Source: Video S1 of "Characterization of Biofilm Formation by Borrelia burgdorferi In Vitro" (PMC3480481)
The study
The authors grow Borrelia burgdorferi, the spirochete bacterium that causes Lyme disease, in vitro and examine the aggregates found in the cultures by optical microscopy, atomic force microscopy and staining, to test whether they have the features of a biofilm.

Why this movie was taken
It accompanies the basic optical description of aggregates. It shows strain B31: two large aggregates with individual spirochetes around them. Cultures were generally kept in BSK-H medium with rabbit serum at 33 °C and 5% CO2, and aggregate cultures were started at 1×10^7 cells/ml; the age and exact conditions of this sample are not stated. Single greyscale panel, no stain or fluorescent marker mentioned. The imaging mode is not given for this movie; the bright objects on a black background look like dark field, in which brightness is scattered light. There is no printed clock or scale bar, and frame interval, total duration and magnification are not stated, so playback speed relative to real time is unknown.

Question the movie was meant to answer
What do the aggregates and the individual spirochetes around them look like, and what, if anything, changes in them during the recording?

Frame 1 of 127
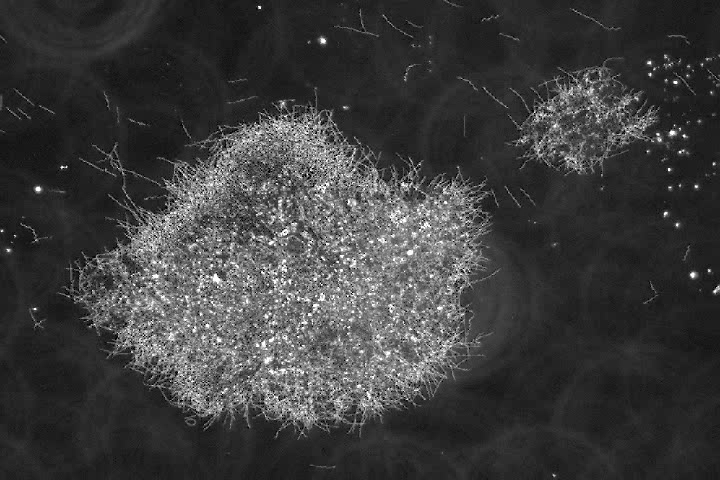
Borrelia burgdorferi B31 is living here in two forms at once: packed into aggregates and as separate spirochetes in the surrounding medium. Each cell is a long, thin flat wave, bent by flagella that lie in the periplasm, between the cell cylinder and outer membrane. In other studies, motors at both poles rotate these flagella, sending waves along the body that drive swimming, even through viscous gels. Cells that stick together can build a community, and the study asks whether such aggregates qualify as biofilms, which requires a surrounding matrix as well as crowding.

The large aggregate is already established: its interior is too dense to resolve single cells, while at its margin spirochetes project outward like a fringe, probably anchored at one end with the other free. The smaller aggregate is looser, with a visible meshwork of filaments; it may be younger, but one frame cannot show that. Single cells lie nearby, mostly extended, and one at the large aggregate's edge appears curled into a loop. Bright granules in the aggregate and medium could be round bodies, membrane blebs or serum debris. Scattered light reveals no matrix directly, and motility can be judged only from later frames.

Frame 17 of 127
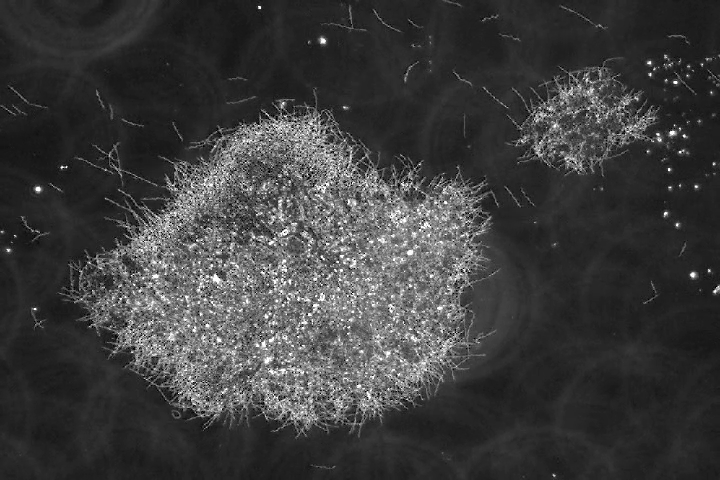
The spirochetes now separate by how firmly they are held. Many free cells above and to the left of the large aggregate have shifted the same general way, by less than half a cell length and with little change in orientation, while both aggregates, most granules and several neighbouring single cells stayed put. A small granule between the two aggregates takes a similar course and goes at least as far. Since a granule cannot swim, this shared movement points to passive drift in a weak flow rather than to swimming, in which cells would be expected to take individual paths and reverse. The cells that did not move are probably stuck to the glass.

The looped cell moved too, but along the large aggregate's margin rather than away from it, so it was probably lying beside the aggregate rather than anchored in it.

Both aggregates keep their outlines, and only a few fringe cells change angle, as expected if they are held at one end and bent by flagellar activity, flow or thermal motion. This shows cohesion or surface attachment, but not what binds the cells. No clear joining or growth is seen.

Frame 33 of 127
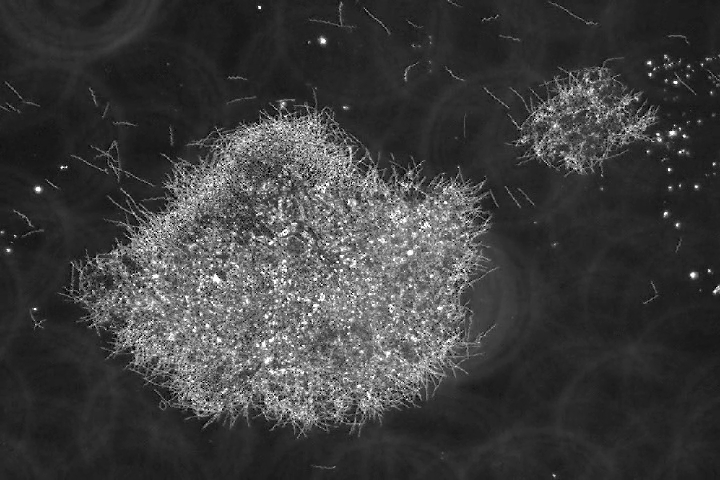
The suspended spirochetes are still being carried passively along the same course. Unattached cells above and beside the large aggregate, and one beyond its far side, creep gradually by similar small distances whichever way they point: some move nearly sideways to their long axes, others nearly along them. Swimming cells would each advance along their own axis, so flow explains this better than flagellar propulsion. The small granule between the aggregates keeps pace or goes farther, which supports flow. A few cells also tilt, as loose rods do in a sheared fluid.

The looped cell is carried farther along the large aggregate's margin, brushing its outermost cells, and stays curled, which supports its being loose. Its coil is a stable shape on this timescale, perhaps a stressed or non-swimming state, though viability cannot be read from scattered light.

Neighbouring cells that stay put, including some near the smaller aggregate, are probably stuck to the glass. Both aggregates keep their outlines and internal pattern, with only slight bending in the fringe. The same flow detaches no clearly visible cells, so the communities hold together under this weak force.

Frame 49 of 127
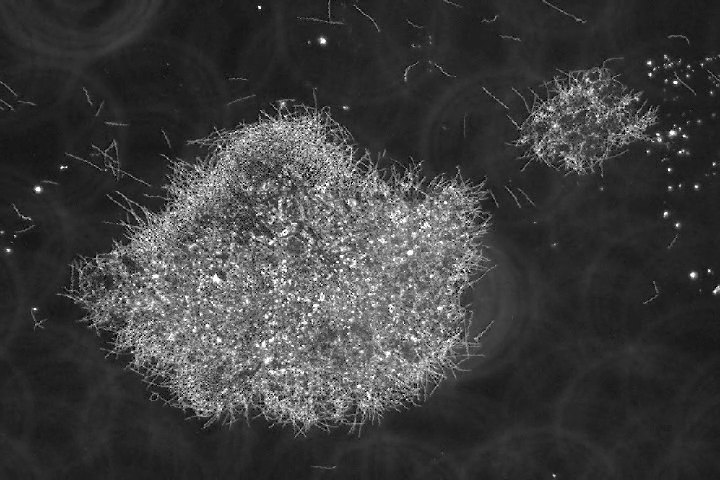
The suspended spirochetes still move as passive passengers. Most of the loose cells above and to the left of the large aggregate, and the one beyond its far side, keep creeping the same way, some tilting slightly. One cell between the tops of the two aggregates travels somewhat farther than the others and than it did before. It is probably higher in the medium, where flow past glass is faster, and the small drifting granule near it also goes farther than most cells; but because the cell's path lies close to its long axis, some swimming cannot be excluded.

The looped cell slides on beside the outermost cells of the large aggregate without uncoiling. In the small triangular tangle beside the large aggregate, the crossed cells hold their place while a neighbouring long cell shifts, so the tangle is probably attached to the glass or to itself. It could be a small cluster, but nothing here shows it growing.

Both aggregates keep their shape and internal pattern. One fringe cell at the large aggregate's lower right margin swings to a steeper angle about its inner end, but there is no clear recruitment or release of cells. Contact with the drifting population has not yet led to capture.

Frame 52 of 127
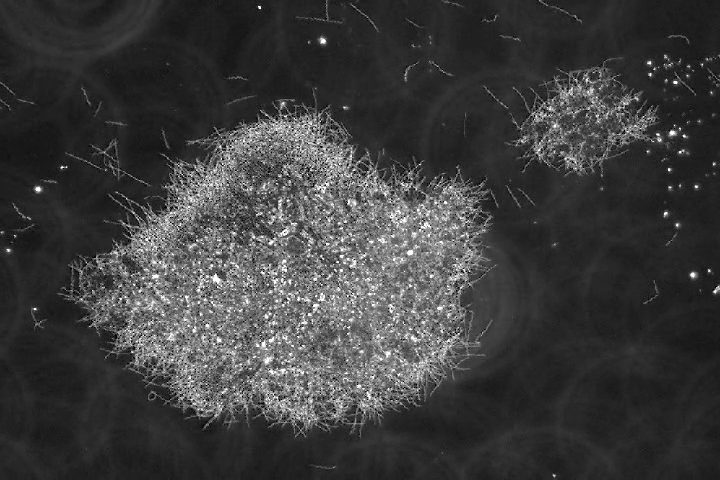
The system changed very little over these three frames. The loose spirochetes are still being carried a very short way in the same shared direction, and the looped cell slides slightly farther along the large aggregate's margin without uncoiling. The cell above the gap between the two aggregates moves roughly along its own axis and without reversing, but now no farther than the other loose cells near the top of the view. Its longer step before this was therefore not sustained. That fits unsteady flow, though an interval this short cannot rule out slow swimming.

The triangular tangle, the neighbouring stuck cells and both aggregates keep their positions. Inside the large aggregate the bright granules hold the same arrangement, so its contents are not visibly being stirred, which probably means that tight packing or adhesion restrains the cells within. Any fringe movement is too slight to separate from flicker, and no cell visibly joins or leaves. So short an interval cannot test for growth.

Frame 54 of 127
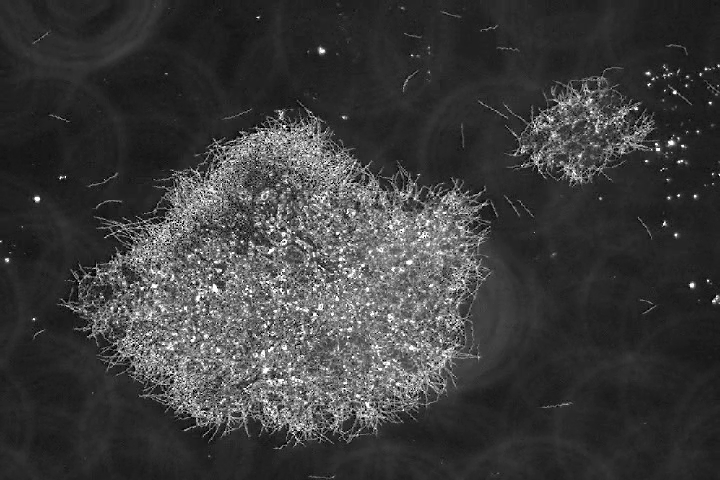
The free spirochete population has been largely replaced while the communities remain. The change falls within one frame step, so this is almost certainly a break in the recording with an unknown gap, not sudden motion. Nearly all the loose cells above and to the left of the large aggregate, including the looped one, are gone, and different cells lie nearby. Flow probably exchanged them, though swimming during the gap is possible.

The triangular tangle has also disappeared, so my earlier reading that it was attached was too strong; it was at most temporarily held.

Both aggregates, nearby granules and several neighbouring cells have shifted together, so the view moved and they kept their places on the glass. The large aggregate retains its outline and major interior granules, but many fringe cells now point or bend differently, and some edge cells of the smaller aggregate do too. The margin is therefore probably more changeable than the core, through pivoting or exchange of cells, although the picture is also slightly sharper, so a small change of focus may account for part of the difference. Neither aggregate has grown: the area they cover is the same or very slightly smaller.

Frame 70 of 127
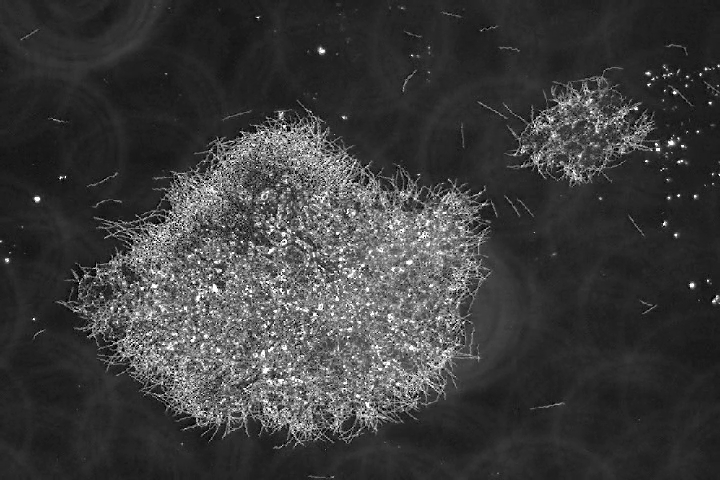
Most of the spirochetes that appeared after the break are now held in place, probably because they have settled on the glass. Cells just outside the large aggregate's left and upper margins, and those between the two aggregates, barely shift. Only a few remain loose: one far above and to the left, one below the smaller aggregate, one beyond the large aggregate's lower right margin, and a thin one lying among the fringe along the lower margin. The three clear of the fringe creep a similar distance the same way, two obliquely to their long axes and the third nearly along its own. A small granule beneath the large aggregate takes a similar course and goes more than twice as far, so weak flow still explains the motion better than swimming.

One held cell beside the left margin stays arched, shifting only slightly at its outer end. Flagellar activity could move a tethered cell this way, but so could flow or thermal motion.

The large aggregate keeps its core granules and most of its fringe in place, and the smaller keeps its meshwork. The fringe differences across the break therefore probably accumulated during the unrecorded gap. No capture, release or growth is visible.

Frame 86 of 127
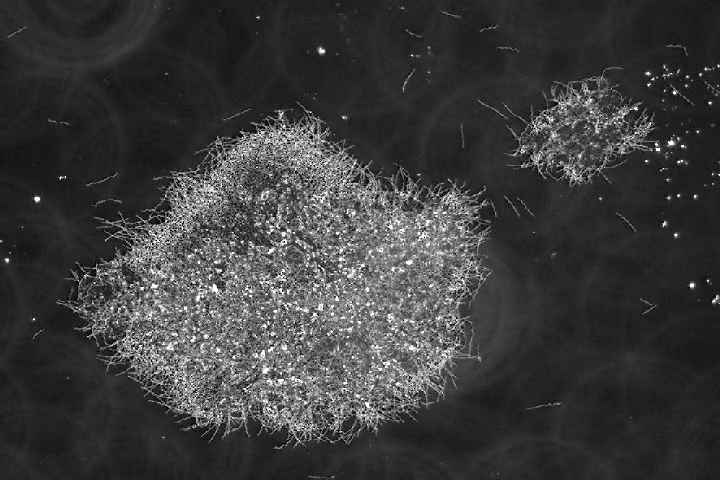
The few loose spirochetes keep drifting in weak flow, but they no longer move equally far. The cell far above and to the left and the one below the smaller aggregate creep steadily the same way, at an angle to their long axes, and the latter tilts slightly. The small granule under the large aggregate shifts in a similar direction and about twice as far, which favours flow over flagellar propulsion. The cell beyond the lower right margin advances much less, perhaps because it lies closer to the glass, where flow is slower, or has begun to stick. None reverses. This last cell happens to lie along the flow, so its direction alone cannot separate drift from slow swimming.

The other single cells stay in place, consistent with adhesion to the glass. At the large aggregate's left margin, several projecting spirochetes change angle slightly while their bases hold; thermal motion, flow or weak flagellar bending could do this. The core granules and the smaller aggregate's meshwork keep their arrangement, so cohesion persists without visible recruitment, dispersal or growth.

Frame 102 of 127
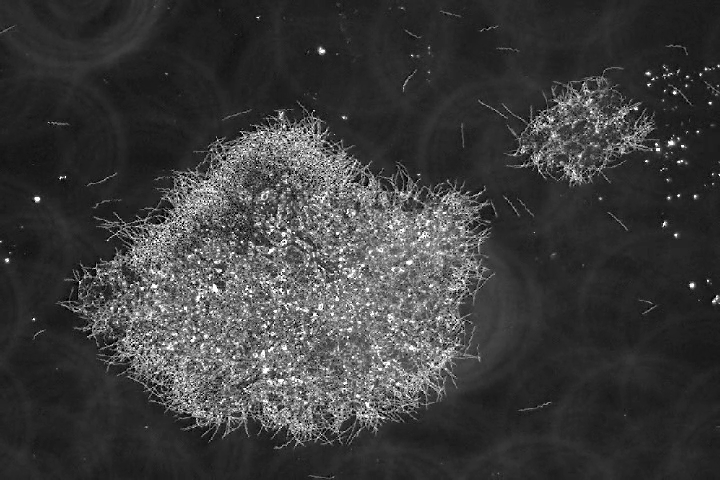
The loose spirochetes are still carried by a weak, shared flow. The cell far above and to the left, the one below the smaller aggregate and the one beyond the large aggregate's lower right margin all creep about equally far the same way, although their long axes point in different directions. The last of these also tilts slightly, and its renewed travel argues against my suggestion that it was beginning to stick. It was probably slowed only briefly, by uneven flow or passing close to the glass. It moves along its own axis, but at the same pace as cells lying obliquely to the flow, and none reverses, so drift remains the better reading.

At the large aggregate's lower margin, the thin loose cell slides between projecting fringe cells in the same direction and at about the same pace, with its leading tip now emerging beyond them. It touches or crosses several without stopping, so meeting the fringe is not enough for capture.

The arched cell beside the left margin flexes, its inner end levelling, while staying in place, as a tethered cell would. Weak flagellar activity could cause this, but so could thermal motion or flow. The large aggregate's core granules and the smaller one's meshwork hold their arrangement, with no visible release or growth.

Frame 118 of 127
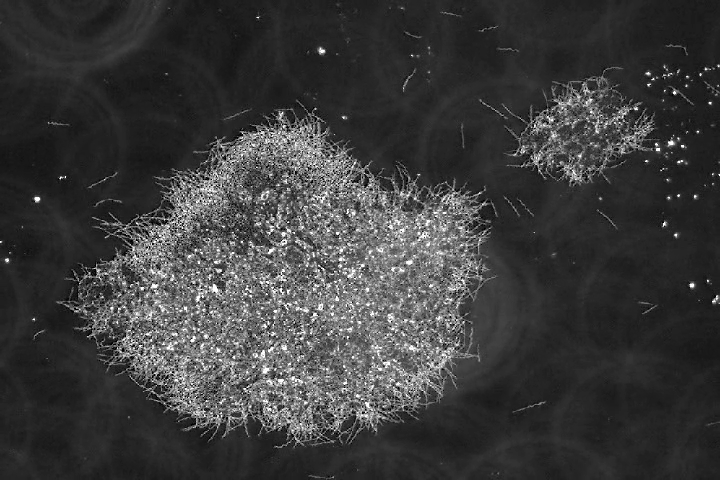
The loose spirochetes are still carried by the same weak flow, which is now exchanging them across the edges of the view. The cell far above and to the left has left the field on the downstream side, while another is entering from the opposite side, roughly level with the cell beyond the large aggregate's lower right margin. The cell beyond that margin and the one below the smaller aggregate creep on the same way with little turning. A small granule beneath the large aggregate travels in the same general direction and two to three times as far. Since a granule cannot swim, this strengthens the case for flow.

The thin cell at the lower margin keeps sliding past the tips of the fringe at the drifters' pace, neither retained by the aggregate nor carried clear of it.

The cell beside the left margin returns to an arch without leaving its place, so its bending is reversible; flagellar activity, flow or thermal motion could each do this. A few fringe cells shift slightly, but both aggregates keep their outlines and internal arrangement. Passing cells are therefore not being visibly captured, and the communities neither shed cells nor grow measurably here.

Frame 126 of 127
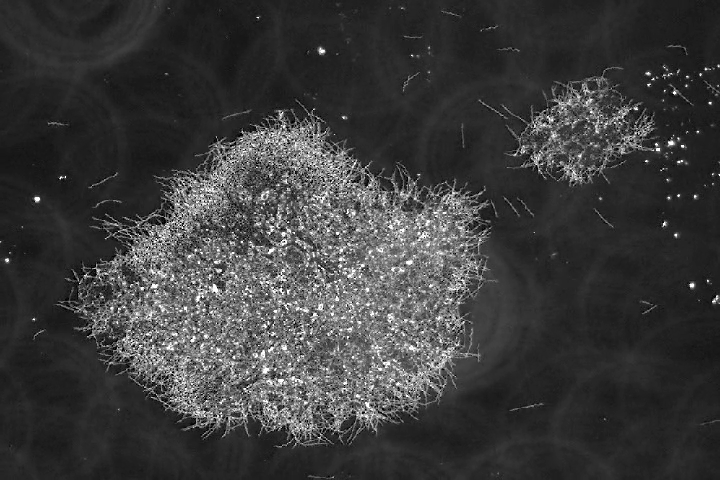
The loose spirochetes are still carried by the weak flow as the recording ends. The cell below the smaller aggregate, the one beyond the large aggregate's lower right margin and the one that recently entered all creep short but unequal distances the same way, without reversing. The small granule beneath the large aggregate again goes farther, on a somewhat oblique path, probably in a faster layer of fluid. The thin cell along the lower margin also slides on past the fringe without being held.

Among the cells that stay put above the gap between the aggregates, one short spirochete swings from a slant to nearly level, and a neighbour bends more sharply. Both probably keep some contact with the glass; flagellar activity, thermal motion or flow could turn or flex them. A fringe cell at the large aggregate's right margin likewise swings its free end to nearly level.

The core granules and the smaller aggregate's meshwork hold their arrangement. Within the recorded stretches, both communities therefore behave as cohesive, persistent structures, with no clear capture, release or growth. That fits a biofilm but does not demonstrate a matrix, which needs the study's staining and atomic force microscopy.

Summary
Borrelia burgdorferi B31 lives here both as cohesive aggregates and as single spirochetes. In the large aggregate, cells pack too densely to resolve and project outward as a fringe; the smaller one is an open meshwork. From frames 1 to 53, loose spirochetes and a small granule drift the same general way, cells doing so whatever their orientation, carried by weak flow, while neighbours probably stuck to the glass stay put. A looped cell is carried along the large aggregate's margin without uncoiling. Between frames 53 and 54 the recording almost certainly breaks for an unknown time: most loose cells and the triangular tangle are gone, and much of the fringe is rearranged, yet both aggregates keep their outlines and the large one its main core granules. From frames 54 to 126 the few remaining loose cells keep drifting, one of them sliding through the lower fringe without being held, and some held cells and fringe cells flex or turn in place. No cell is clearly seen swimming, being captured or being released, and neither aggregate measurably grows. Real durations are unknown.

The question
The movie answers this partly. It clearly shows form: a dense, granular aggregate fringed with spirochetes, a looser one, and mostly extended single cells around them (frames 1 and 54). It also shows what changes: loose cells drift (frames 1 to 53, 54 to 126), a few held cells and fringe tips bend or swing, and the aggregates persist, their covered area constant to within about 1% (large) and 2% (small) in each recorded stretch. The largest change, the exchanged free cells and altered fringe at frame 54, happened off camera, so its cause and speed are unknown. Without a clock or scale, rates cannot be given. Growth over longer times, viability and any matrix remain untested, so the movie fits a biofilm without demonstrating one.

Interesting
First, the large aggregate's fringe is more mobile than its core. It differs across the break while the main core granules persist (frames 53 and 54), and within each unbroken stretch the fringe pattern also changes more than the core. Its margin may pivot or exchange cells around a stable core. I am fairly sure of the difference, but not of its cause, and slight refocusing could add to the change at the break. Continuous imaging of mixed, differently labelled cells would test exchange.

Second, no free spirochete clearly swims, although this species swims in liquid at an estimated 4 µm per second [PMC2237901]. Granules that cannot swim drift as far as the cells or farther, so I am fairly sure that flow dominates; a few cells do move along their own axes, so slow swimming is not excluded. Cooling, age, stress or slow playback could explain the lack of swimming. Timed imaging at 33 °C in a sealed chamber, with beads and a non-motile flagellar mutant, would separate drift from swimming.

Third, bright granules stud the large aggregate's core and lie in a patch beside the smaller one. They could be round bodies, blebs or, outside the aggregates, serum debris, and within the core simply crossing cells; I cannot choose between these. Membrane, DNA and viability stains with confocal imaging, plus cell-free medium controls, would identify them.

